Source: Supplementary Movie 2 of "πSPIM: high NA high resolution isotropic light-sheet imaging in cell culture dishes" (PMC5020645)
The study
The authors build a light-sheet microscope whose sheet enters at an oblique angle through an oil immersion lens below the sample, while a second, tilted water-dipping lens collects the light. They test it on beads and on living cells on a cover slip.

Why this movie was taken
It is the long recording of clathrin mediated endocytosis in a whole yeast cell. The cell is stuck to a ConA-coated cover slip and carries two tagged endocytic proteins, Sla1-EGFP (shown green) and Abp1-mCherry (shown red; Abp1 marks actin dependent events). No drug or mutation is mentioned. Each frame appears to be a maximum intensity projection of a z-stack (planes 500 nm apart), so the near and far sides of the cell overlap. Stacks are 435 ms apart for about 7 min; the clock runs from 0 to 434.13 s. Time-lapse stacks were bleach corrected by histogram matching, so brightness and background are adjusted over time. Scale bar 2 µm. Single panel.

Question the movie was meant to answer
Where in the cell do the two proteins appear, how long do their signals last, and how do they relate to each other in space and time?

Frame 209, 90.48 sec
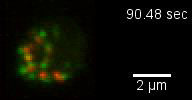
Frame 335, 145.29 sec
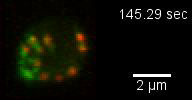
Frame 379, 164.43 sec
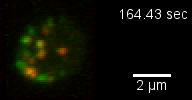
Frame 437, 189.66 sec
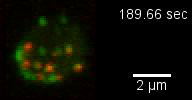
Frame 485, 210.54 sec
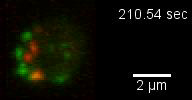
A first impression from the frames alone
Endocytic sites repeatedly encircle a patch-poor zone on the left side. Frames: Sla1 and Abp1 patches surround a poorly populated area about 1 µm wide near 87-90 s, again at about 161-174 s (not called a ring in the notes), then at 241-248, 309-314 and 393-397 s. Each ring fires and dissolves. Established: in polarised budding yeast, endocytic sites have been reported to ring, or corral, the central zone where Cdc42 is active and exocytosis is concentrated. Inference: the empty centre may be an exocytic polarity zone that persists while the endocytic sites around it turn over, so an unbudded cell could be in early polarity establishment. Alternatives: the curved near and far surfaces overlap in projection, or 500 nm plane spacing creates contour-like arcs.

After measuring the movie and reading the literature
One brief endocytic ring, no proven lasting zone
In one yeast cell endocytic spots crowd one side for seven minutes and once form a clear ring for about ten to fifteen seconds, but randomised versions of the same crowded spots make rings as sharp, so a lasting empty zone behind the rings is not supported.

The test that would settle this, mapping sites in depth beside a marker of active Cdc42 or exocytosis, cannot be run on a projected two-colour movie of one cell. What follows is what the projection allows.

Clathrin-mediated endocytosis in yeast happens at short-lived cortical sites. The first reader saw five rings on the left side around a gap about 1 µm wide, and suggested a lasting zone of exocytosis ringed by endocytosis.

One of the five is clear. Between about 83 and 95 s an inner Sla1 arc completes a loop with the crowded left edge, then gains Abp1 and breaks up. Its core is less than half as bright as its weakest side. A loop near 309-320 s is plausible. The remaining three are weak: one has a bright bar across it, one a bright core, and one fits elsewhere.

Even the clear ring is not rarer than chance. When each tracked site was moved at random by about a third of a micrometre and the movie rebuilt, 4 of 14 rebuilt movies held a ring as sharp as the best real one.

What lasts is the side bias: 238 of 352 sites lie on the left, in 8 of 8 time bins. That is ordinary for a polarising or recently divided yeast cell (inference), and is counted in this cell only.

A fixed zone empty for seven minutes should leave a hole. The deepest hole on the left is matched by 36% of random versions, whereas a planted zone was found in 60 of 60 trials and a slightly drifting one in 83%. Sites are also born within the ring cores.

Several results point the other way. The centre chosen from the first ring stays sparse at other times, 6 sites where 10-13 were expected (P=0.08 or 0.018), although a quarter-micrometre shift removes this. Some ring scores exceed shuffled, jittered or smooth-sphere versions, but that score barely responds to a planted collar. Zones lasting a minute or less, or wandering widely, would mostly be missed: power 7-32%.

Coarse plane spacing is not needed, as Movie 1 with 100 nm planes gives comparable scores. Overlap of near and far cortex cannot be excluded.

The paper plots rates and timing, not rings. Patches surrounding growth sites are already in print; the corralling paper could not be opened. Seen: one brief ring and a lasting side bias. Contradicted: a fixed, fully empty zone. Untested: a partial, brief or wandering zone, and any cause.

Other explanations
A. An exocytic/Cdc42 zone ringed by endocytosis. For: sparse core at (38,55), several best-fit windows near there. Against: no hole beyond chance; ring sharpness within chance; sites born in the core; no marker or visible bud. A fixed, fully empty zone of at least 0.3 µm radius throughout is contradicted; a partial, short-lived or widely wandering one is untested. About 15%.

B. Near and far surface overlap in projection. Cannot be separated, as z is lost; it is part of the best explanation. The smooth biased sphere under-predicts ring scores, so smooth overlap alone does not fit; real sites cluster more. As sole cause about 8%.

C. Contour arcs from 500 nm plane spacing. Movie 1 has 100 nm planes and still has >=7 scores in 38%, 16% and 20% of sampled frames (xy, xz, yz) against 33%, 20%, 24% after jitter, so coarse planes are not needed. Against a pure chance reading, its xy view reached 8 of 8 in 11% versus 2.7%. As sole cause about 3%.

D. Bleach correction or display scaling: changes whole-frame brightness, cannot place spots in rings. About 1%.

E. A former division site on the left. Could explain the side bias; untestable here. About 3% for the rings.

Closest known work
PMC4985162 is the nearest paper I opened (passages). It states that actin patches are predominantly at membrane regions surrounding sites of polarised growth, and that exocytic docking sites and patches relocate together, starting at the incipient bud site in unbudded cells. Same: side bias and the idea of patches around a growth site. Different: it identifies the growth site; this movie cannot. Left as new: nothing established; at most one brief collar seen in one whole-cell projection.

PMC3575534 (Jose et al. 2013, endocytosis-based cortical corralling; title from the reference list): tried, not open, NOT read. By title, the direct precedent.

PMC3052744 (Layton et al. 2011, vesicle traffic and Cdc42 polarity): tried, not open, not read.

PMC12387980 (Neurospora endocytic cap to collar; abstract only) and PMC3697460 (Candida hyphal tip, exocyst and actin patches; abstract only): related patterns in hyphae.

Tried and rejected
Per-frame ring score against time shuffling, jitter and a biased sphere: weak planted control, not relied on. Image ring contrast: fitted centres move with the window, descriptive only. Rendered-movie ring contrast: 14 random movies per setting, planted rings 2.0-4.4, so it shows ring 1 is within chance but is not a sensitive detector. Hole test by thirds of births: P=0.31, 0.64, 0.88. Hole test in windows: 0 of 14 (30 s), 0 of 7 (60 s), 0 of 3 (120 s) below 0.05, but power only 7%, 14% and 70%, so the first two say nothing. Fixed-centre holdout: borderline at one centre of four tried. Tracking uses every second frame and merges overlapping sites; detection thresholds were not varied.

